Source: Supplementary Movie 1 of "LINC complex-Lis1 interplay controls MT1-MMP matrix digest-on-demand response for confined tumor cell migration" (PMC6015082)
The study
The authors film human cancer cells moving through 3D fibrillar type I collagen gels of different pore size, and ask how confinement, the nucleus and its links to the cytoskeleton relate to MT1-MMP, a membrane-bound protease that cuts collagen and is stored in intracellular endosomes.

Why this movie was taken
It is the small-pore condition, without knockdown, for later comparison with other gels and treatments. MDA-MB-231 breast carcinoma cells express H2B-GFP (green, nucleus) and MT1-MMP-mCherry (red, MT1-MMP-containing endosomes). They are embedded in collagen at 2.0 mg/ml polymerized at 37 °C, which gives smaller pores than polymerization at 20 °C; part of the collagen is fluorescently labelled (blue). The medium contains HGF. Single panel, confocal spinning-disk z-stacks, probably shown as a projection. One image every 5 min; the printed clock is h:min and runs from 00:00 to 09:10. Scale bar 10 µm.

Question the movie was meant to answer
Where are the MT1-MMP endosomes relative to the nucleus and its direction of movement in a cell in small-pore collagen, and does this change over time?

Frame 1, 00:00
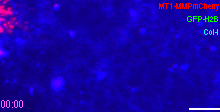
A breast carcinoma cell in a dense collagen I network can squeeze its cytoplasm through narrow gaps, but its nucleus is large and stiff and usually limits passage. Where pores are too small, the cell must deform the nucleus or widen the path. MT1-MMP does the widening by cutting fibrils at the cell surface. A reserve of the protease sits in late endosomal compartments, which motors carry along microtubules and which deliver it to the plasma membrane by exocytosis. Where the cell keeps this reserve relative to the nucleus could therefore decide where it digests matrix, and this experiment follows both as the cell moves through small pores.

At the start, only part of one cell lies in the field. Its MT1-MMP endosomes form a dense, punctate cluster at the upper left edge, with sparser, fainter puncta extending several micrometres into the gel. No H2B signal is visible, so the nucleus is probably outside the field, and neither polarity nor direction of movement can be judged yet. The collagen ahead is continuous haze with brighter clumps, probably aggregates, and shows no obvious cell-sized track, though individual pores are not resolved. Weak mCherry-channel signal on some clumps may be bleed-through or debris rather than endosomes.

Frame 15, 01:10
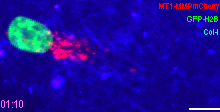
The cell is migrating nucleus-last: it carries its MT1-MMP reserve directly in front of the nucleus, and both advance into the gel. The endosomes enter first; a sliver of the H2B-labelled nucleus follows at 00:05, and its front edge covers about 15 µm between 00:25 and 01:10 (roughly 0.3 µm/min). This confirms that the nucleus began outside the field and now defines the direction of movement.

Most endosomes keep pace within about 10–12 µm of the leading nuclear edge, with very few behind it. A faint punctum some 25 µm ahead suggests a long, thin protrusion. Holding the cluster there probably involves microtubule motors, perhaps with a centrosome in front of the nucleus, but the cytoplasm may simply be roomiest there.

The nucleus, whole in the field from about 01:05, is a broad oval, about 15 by 11 µm, without a deep constriction. Its steady passage through small pores fits collagen being cleared ahead, although cleavage itself is not visible. Collagen clumps ahead shift forward by about 1 µm, which suggests the cell is straining the network; the collagen image is renewed only every 20 min, so this cannot be timed against single nuclear steps.

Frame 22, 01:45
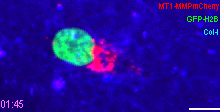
The nucleus is catching up with its MT1-MMP reserve, so the gap the endosomes span in front of it is shrinking. Its front edge advances about 13 µm, at roughly 0.45 µm/min until 01:30 and then nearer 0.3 µm/min, while the front of the main endosome cluster gains only about 7 µm. The endosomes consequently pack into a dense cap about 7 µm deep against the leading nuclear face, and only rare puncta lie behind.

The most distal puncta hardly advance, so their lead falls from about 25 to 12–15 µm: the cell body is moving into an existing protrusion faster than that protrusion appears to extend. Forward nuclear transport, by pulling or rear contraction, could compress the cluster; so could dynein drawing endosomes toward a centrosome near the nucleus, and the movie cannot separate these.

The nucleus rounds slightly by 01:45 but shows no constriction. It passes over or under a collagen clump that barely moves, an overlap produced by projection.

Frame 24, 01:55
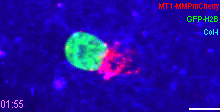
The nucleus surges forward and its MT1-MMP reserve moves with it, so the compression noted earlier does not continue. Both nuclear edges advance over 1 µm by 01:50, then about 2–3 µm in the next 5 min (near 0.55 µm/min, about as fast as its quickest earlier step at 01:25–01:30). The main endosome cluster gains a similar distance but loosens into finer strands, and the most distal bright puncta, almost stationary, are overtaken and now lie at its front. Their lead drops to about 10 µm.

The nucleus tapers, its leading end blunt-pointed and flattened obliquely where the endosomes abut it. Forward pulling on its front, or lateral confinement by collagen, could produce this; rear contraction alone would explain the shape less directly. The burst may reflect release from a local obstacle, but no narrow gap is resolved. Endosomes now overlap a collagen clump flanking the path, which could bring protease to it, although projection cannot establish contact and no cleavage is visible.

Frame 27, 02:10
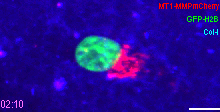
The nucleus lets its rear catch up, then pushes its front ahead. Until 02:05 the rear advances slightly faster than the front (about 3 versus 2 µm), shortening the nucleus from about 14 to 13 µm. In the next 5 min the front gains about 2 µm and the rear only 0.5 µm, leaving it nearly 15 µm long and about 1 µm narrower than at 01:55. Alternating rear squeezing and front pulling could do this, as could reorientation in the projection, since the chromatin pattern also shifts.

The MT1-MMP reserve stays ahead throughout. By 02:10 its loose strands have consolidated into a dense cap abutting the oblique leading face, so the earlier loosening was transient. Fainter puncta 13–17 µm ahead may mark a thin protrusion along the future path.

The cell is leaving a mark in the gel: where the nucleus has just passed, the collagen is roughly a tenth dimmer than before the cell arrived, relative to its surroundings, in a band about as wide as the nucleus. Cleavage and pushing fibrils aside would both dim it, and the movie cannot separate them. A collagen clump that overlapped the nucleus at 01:55 now lies beside its rear flank, having barely moved.

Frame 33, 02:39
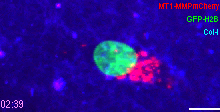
The nucleus keeps travelling and its MT1-MMP reserve travels with it, so the cap is now being carried rather than compressed. Over 29 min the nuclear front gains about 5 µm and the rear about 6 µm, fastest from 02:20 to 02:35 (roughly 0.2–0.25 µm/min). The main endosome cluster gains a similar distance and stays against the oblique leading face, off the nucleus's long axis. The nucleus drifts toward that side, as if the path were turning that way.

Some endosomes overlap the nucleus or lie along its flank, and a few small puncta show up behind it, as they have on and off since 01:45. They may be trafficked or left rearward; the reserve remains overwhelmingly in front. Distal puncta again hardly advance, so their lead shrinks.

Collagen condenses around the advancing reserve: by the 02:30 collagen image the rim ahead and the zone under the cap are about a tenth brighter than the same gel before the cell arrived, while the dimmer band behind the nucleus lengthens. Fibrils pulled toward the protrusion or pushed ahead of the cell could both do this; the small backward shift of the clump behind is partly field-wide, so it says little about adhesion release. The nucleus shortens slightly without constriction.

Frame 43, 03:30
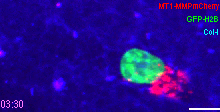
The cell continues its nucleus-behind-endosomes migration and carries its MT1-MMP reserve as a stable polarised cap. From 02:39 to 03:30 the nucleus and main endosome cluster each gain about 9 µm (0.18 µm/min), and the reserve stays against the oblique leading face. The nucleus again drifts toward the cluster's side, supporting a turning path.

Its advance is stepwise: between 02:55 and 03:05 the rear gains about 3 µm and the front 2 µm, rounding the nucleus to 13 µm long. By 03:15 the front has moved another 1 µm while the rear holds still, restoring 14 µm and a tapered leading end; both edges then advance together. Repeating the 02:05–02:10 sequence, this probably reflects alternating rear contraction and front pulling, though rotation in projection could contribute.

Endosomes now overlap the collagen brightening ahead, where protease could be needed; contact and cleavage remain unseen. The rear puncta disappear by 03:05, and a clump the nucleus overlapped is left behind, almost unmoved.

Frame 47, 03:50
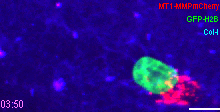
The cell is turning toward the side where it keeps its MT1-MMP reserve, and its nucleus is now swinging round to follow. The nuclear centre moves about 5 µm in 20 min (0.25 µm/min, faster than the previous interval's average). It first shifts mainly sideways toward the endosomes while its rear barely advances, then both ends move forward together from 03:35. Its long axis tilts toward the cluster, and the nucleus lengthens by up to 1 µm by 03:45 while narrowing slightly, with no constriction. A pull on the front through its cytoskeletal links could steer and stretch it this way, but so could collagen resisting on the opposite side.

The reserve stays at the leading face. It frays into strands by 03:40–03:45 and gathers again by 03:50, as before, while more endosomes overlap the nuclear front in projection. A punctum on the trailing flank, if it is the same one, gains on the nucleus after 03:40, which suggests forward transport toward the reserve.

The nuclear tip now overlaps collagen signal with endosomes beside it, but contact and cleavage remain unresolved.

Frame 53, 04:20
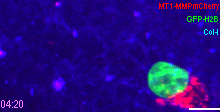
The cell keeps its MT1-MMP reserve in front while the nucleus closes the distance in uneven steps. The nuclear centre moves 4–5 µm in 30 min (about 0.15 µm/min, slower than before), still drifting toward the endosomes' side. Both ends advance about 2 µm by 04:00, pause until 04:05, then resume. From 04:05 the rear gains nearly 3 µm but the front just over 1 µm, and at 04:15–04:20 almost all of the gain is at the rear. The nucleus shortens to about 13 µm and its tapered tip becomes blunt.

This repeats the earlier rear catch-up, and is probably rear contraction pushing against resistance at the front. However, the chromatin pattern also changes sharply by 04:20, so rotation or tilting could contribute.

Distal endosomes spread ahead by 03:55, then stay nearly in place as the nucleus approaches; their lead falls from about 9 to 6 µm. The dense reserve still lines the oblique leading face, with a patch beside the trailing flank at 04:20. Part may now lie outside the field. Collagen cleavage remains unseen.

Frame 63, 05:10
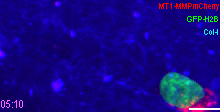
The cell keeps advancing behind its MT1-MMP reserve, but more slowly: the nuclear centre moves 5–6 µm in 50 min (about 0.11 µm/min). The front-then-rear cycle continues. By 04:30 the front gains over 2 µm and the rear about 1 µm, lengthening and tapering the nucleus; after a pause, the rear catches up by 04:45. The tip then extends again by 05:10. The long axis now points toward the reserve, consistent with front pulling or channelling by collagen, while the flattened outer flank slides past a nearly stationary clump without a deep constriction.

Endosomes still abut the leading face, and more puncta overlap the nuclear front from 04:55, probably above or below it. The trailing-flank patch breaks up by 04:35 and largely disappears by 04:45, so it was transient. Because the cluster is leaving the field, its smaller area does not show protease depletion. The abrupt H2B dimming by 05:10 more likely reflects focus or depth than chromatin change.

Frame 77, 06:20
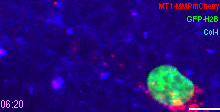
The cell is reversing: its nucleus backs toward the route it came along, and MT1-MMP endosomes appear on that side before the backward movement. The nucleus first advances 1–2 µm by 05:20 and lingers there. By 06:20 its former rear has retreated about 6 µm and its former front about 4 µm, mostly after 05:40 (roughly 0.1–0.15 µm/min).

From 05:25–05:30, with the nucleus still near its farthest point, sparse puncta appear 5–9 µm behind it. They later scatter over more than 15 µm, probably inside a new protrusion, with a small patch at the adjoining nuclear flank. Most of the visible reserve still lies over or against the former leading side, now trailing, so repolarisation is incomplete. Microtubule transport could bring endosomes across, though this is not shown. The band of dimmer collagen left on the outward trip is still present behind the nucleus and could offer less resistance.

By 06:20 the nuclear flank is slightly concave near the collagen clump, though without a deep constriction. H2B brightness recovers by 05:15, supporting a focus or depth cause for the dimming.

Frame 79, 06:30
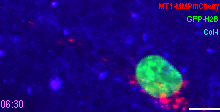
The cell's reversal is now accelerating: the nucleus moves back without its main MT1-MMP reserve in front. The nucleus travels about 2 µm by 06:25 and 3 µm in the next 5 min (roughly 0.6 µm/min, matching the fastest earlier step). Both edges move together and its length hardly changes, while its slightly concave flank straightens as it passes the collagen clump.

The new protrusion probably extends too: scattered endosomes now reach some 37 µm ahead, compared with about 25 µm, and several appear elongated along its likely axis, perhaps through rapid microtubule transport or tubular shape. A small patch persists at the leading flank, but most of the reserve follows in loose clumps at the trailing face, so repolarisation remains incomplete. Speed with so little protease ahead fits easier passage along the dimmer collagen corridor left earlier, which the nucleus is now re-entering.

The collagen image renewed at 06:30 shows clumps beside the nucleus and protrusion displaced 1–2 µm in the travel direction since 06:10, against about 0.6 µm elsewhere. Their weak mCherry-channel signal, imaged every 5 min, drifts gradually from about 06:00, so the network is strained through the reversal rather than released in the burst.

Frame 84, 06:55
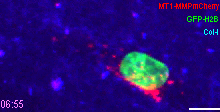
The cell's reversal continues, first slowing and then regaining speed, while MT1-MMP endosomes spread along one side of the nucleus toward the new front. The nucleus moves about 5 µm in 25 min; after the 06:30 burst it nearly pauses by 06:40, then speeds up to about 0.3 µm/min by 06:55. Its front gains slightly more than its rear and it narrows by about 1 µm without a constriction.

From 06:45, more puncta line the adjoining flank and leading end and form a loose trail into the protrusion, so repolarisation is progressing, probably by microtubule transport. The densest reserve still trails, now drawn into a compact tail, as if the rear were narrowing. The farthest puncta seen at 06:30 are gone, and the lead drops from 37 to about 23 µm.

Between the collagen images of 06:30 and 06:50, part of the network ahead springs back toward the nucleus by up to about 1 µm, undoing some of its earlier displacement, while clumps elsewhere move about 0.3 µm. Relaxing strain or renewed traction by the protrusion could do this; the 20-min collagen interval is too coarse to tie it to the nucleus's speeding up.

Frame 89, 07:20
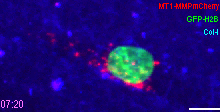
The cell keeps reversing and moves more of its MT1-MMP reserve to the new front, tipping the balance: by 07:15–07:20 slightly more than half of the endosome signal outside the nuclear outline lies on the leading side, against about a third at 06:55. The nuclear centre travels nearly 5 µm in 25 min (about 0.19 µm/min). Both ends advance together until 07:10 (fastest at 07:05–07:10, near 0.3 µm/min) and almost stop by 07:15; then the rear gains about 1 µm against about 0.5 µm at the front, rounding the nucleus. This resembles the earlier rear catch-up, though the chromatin pattern shifts, so rotation may contribute.

Endosomes gather at the leading face and in a trail reaching 25 µm ahead, while the dense trailing tail shortens to a compact patch. Forward microtubule transport probably contributes, although exocytosis or focus could also shrink the tail.

Between the collagen images of 06:50 and 07:10 a clump flanking the protrusion shifts about 1 µm toward the nucleus while a larger one stays put, which suggests local traction but cannot be tied to the fastest step. Endosomes also collect beside the clump now abutting the nuclear front, where protease could be useful; no cleavage or deep constriction is visible.

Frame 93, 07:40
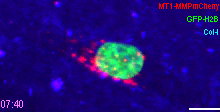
The cell is largely completing its repolarisation: the MT1-MMP endosomes at the new front grow from just over half to about three quarters of the signal outside the nuclear outline. By 07:40 they form a dense cap against the leading face, while the trailing reserve, stretched into a thin strand along the same flank at 07:25–07:30, shrinks to a small patch. The strand suggests endosomes pass round the nucleus along that flank, probably on microtubules, although some could simply be overtaken or lost by exocytosis. A lone punctum about 12 µm behind the nucleus at 07:35 is gone by 07:40.

The nucleus gains about 2 µm by 07:25 (near 0.4 µm/min), then slows to roughly 0.15 µm/min. The bright distal puncta advance much less than the nucleus and the faint farther ones fade, so the lead of the bright endosomes falls to 7–8 µm, recalling the earlier cap formation.

The nucleus slides past the almost stationary collagen clump without a deep constriction. Endosomes appear on the clump's far side at 07:35 and overlap it by 07:40, placing protease near a possible obstacle; cleavage remains unseen.

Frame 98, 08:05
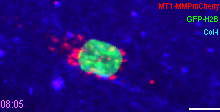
The cell keeps reversing, now with its MT1-MMP reserve advancing in front of the nucleus instead of being overtaken. Until 07:50 the nuclear rear gains about 3 µm and the front 1.5 µm, shortening the nucleus from about 15 to 14 µm. This is another rear catch-up, probably contractile. Both ends then advance together at 0.2–0.3 µm/min.

The dense cap stays at the leading face, while endosomes beyond it spread forward and sideways, keeping a 7–9 µm lead; fainter puncta lie about 19 µm ahead. Transport into an extending protrusion would explain this. A collagen clump beside them shifts about 0.6 µm toward the protrusion by 07:50, again suggesting traction.

The nucleus flattens along the nearly stationary clump it is passing, without a deep constriction. The trailing-flank patch travels with it, but a few puncta gather at its rear, and one appears about 10 µm behind at 08:05. Similar puncta preceded the previous reversal, but one frame cannot show a new switch. Cleavage remains unseen.

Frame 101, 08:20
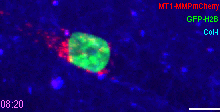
The cell keeps reversing at a steady pace, its nucleus and MT1-MMP reserve moving as a unit. The nuclear centre advances about 4 µm in 15 min (roughly 0.26 µm/min), the rear gaining slightly more than the front. The dense cap gains nearly 3 µm and stays against the leading face, which flattens. Pulling through cytoskeletal links or collagen resistance could shape it, as could rotation, since the long axis also swings.

Beyond the cap, endosomes tighten into a tapering trail reaching over 20 µm ahead, probably inside the protrusion, so supply still points forward. The rear puncta fade, and the one seen about 10 µm behind trails the nucleus at a similar distance at 08:15 and is gone by 08:20. This weakens the hint of another reversal.

The collagen image renewed at 08:10 shows a clump beside the leading shoulder displaced about 1 µm in the travel direction since 07:50, roughly 0.5 µm more than the field as a whole; the cell may be pushing it or the protrusion pulling it. MT1-MMP signal overlaps it at 08:20 as the nucleus draws alongside; contact and cleavage remain unseen. The other clump now sits at the nuclear rear, passed without deep constriction.

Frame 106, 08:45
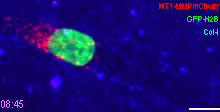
The cell is finishing its repolarisation while it keeps moving back: the last sizeable trailing patch of MT1-MMP endosomes breaks up as the reserve ahead grows into a broad fan. From 08:25 the patch scatters into puncta, and a line of signal then builds along the adjoining flank nearer the front. This supports passage round the nucleus on that side, probably along microtubules, though exocytosis or focus could contribute. A few puncta remain behind. The fan reaches about 13 µm ahead, close to the field edge, so its true lead is uncertain.

The nucleus advances about 0.4 µm/min until 08:30, nearly stops at 08:35–08:40, then resumes. Its front gains almost 7 µm and its rear 5 µm along the direction of travel, but most of that difference comes from its long axis swinging by about 10° into line with the path. It lengthens by only about 1 µm and narrows by as much, as front pulling or lateral confinement would do.

The leading-shoulder clump stays put as the nucleus comes to overlap it, without a deep indentation, so the nucleus probably passes above or below. Its MT1-MMP overlap fades by 08:25–08:30; cleavage remains unseen.

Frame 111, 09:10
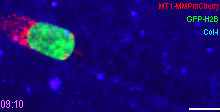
The cell ends the movie moving steadily in its reversed direction, with the nucleus following its MT1-MMP reserve. The nucleus travels about 7 µm in 25 min, near 0.3 µm/min until 09:00 and then slowing to about 0.2. Its two ends advance almost together while it stays elongated at about 16 µm, without the earlier front-then-rear cycles.

By 08:55 the endosome patch on the flank has joined the leading cap, apparently gaining on the nucleus. This further supports transport forward round it, probably along microtubules. The cap thickens at that corner while the fan spreads to the field edge, so its full lead is hidden. A few puncta and a short streak at the rear, perhaps in a thin tail, remain minor.

The overlapping collagen clump stays put and ends at the nucleus's trailing shoulder, supporting passage above or below it. The nucleus has retraced its outward path to within about 1 µm, along the corridor of dimmer collagen it left, which still persists behind it. Across the movie, the reserve leads in both persistent phases and relocates during reversal, mostly after the nucleus has already moved. Polarisation therefore tracks direction, but neither its necessity for passage nor collagen cleavage is shown.

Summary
A carcinoma cell crossing dense collagen must get its large, stiff nucleus through. It carries endosomes stocked with MT1-MMP, a protease that can widen pores when delivered to the surface. Here the endosomes enter the field first (00:00) and the edge of the nucleus follows at 00:05. Until about 05:20 the nucleus advances behind a dense endosome cap at 0.1–0.6 µm/min, slowing late, often with its front and rear alternating. Collagen brightens around the cap, and a corridor about as wide as the nucleus, roughly a tenth dimmer, stays behind it. The cell then reverses. Sparse endosomes appear on the opposite side at 05:25–05:30, and the nucleus backs up, briefly reaching 0.6 µm/min by 06:30, while most of the reserve still trails. Between 06:45 and 07:40 the reserve shifts to the new front, probably along microtubules, and the last large trailing patch breaks up by 08:45. The movie ends at 09:10 with endosomes leading again. The nucleus never constricts deeply. Nearby collagen clumps sometimes shift, suggesting strain or traction, but collagen is imaged only every 20 min and cleavage is not visible.

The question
In both persistent phases, MT1-MMP endosomes sit mainly in front of the nucleus, against its leading face (02:39, 09:10). The position does change: at reversal the reserve trails (06:20–06:30), the new front holds just over half of the signal outside the nuclear outline by 07:15–07:20, and about three quarters by 07:40. The bulk of the reserve thus follows the nuclear reversal rather than preceding it, although a few endosomes go first. At 02:39 and 07:40 the nucleus occupies nearly the same place, yet the reserve is on opposite sides, so its position follows travel direction rather than location in the gel. The movie answers the question clearly for this cell, except that the field edge hides part of the reserve around 05:10 and 09:10. It shows one cell in projection, and not whether this polarity is needed for passage.

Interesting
First, the cell reverses and its nucleus retraces its outward path to within about 1 µm, briefly fast with little reserve ahead (06:25–06:30). The dimmer collagen corridor along that path persists for hours, so an opened track could guide and ease return. I am sure of the retracing and fairly sure of the corridor; whether it was cut or pushed open, and whether it sped the cell, is a guess. Image fibrils by reflectance, stain cleaved collagen, and add an MT1-MMP inhibitor only after reversal.

Second, the nucleus's front and rear often advance alternately (02:05–02:10, 04:20–05:10, 07:20), but not in the last 25 min. This could mean alternating front pulling and rear contraction. Confidence is moderate, because rotation could mimic it. Test with 3D nuclear tracking, a myosin II reporter, and local inhibition or laser ablation at front or rear.

Third, during repolarisation endosomes line one nuclear flank (07:25–07:40, 08:25–08:55), perhaps following microtubules or a centrosome that relocates. I am fairly sure of the pattern, not the mechanism. Label the centrosome and microtubules, photoconvert trailing endosomes, and inhibit dynein or kinesin.

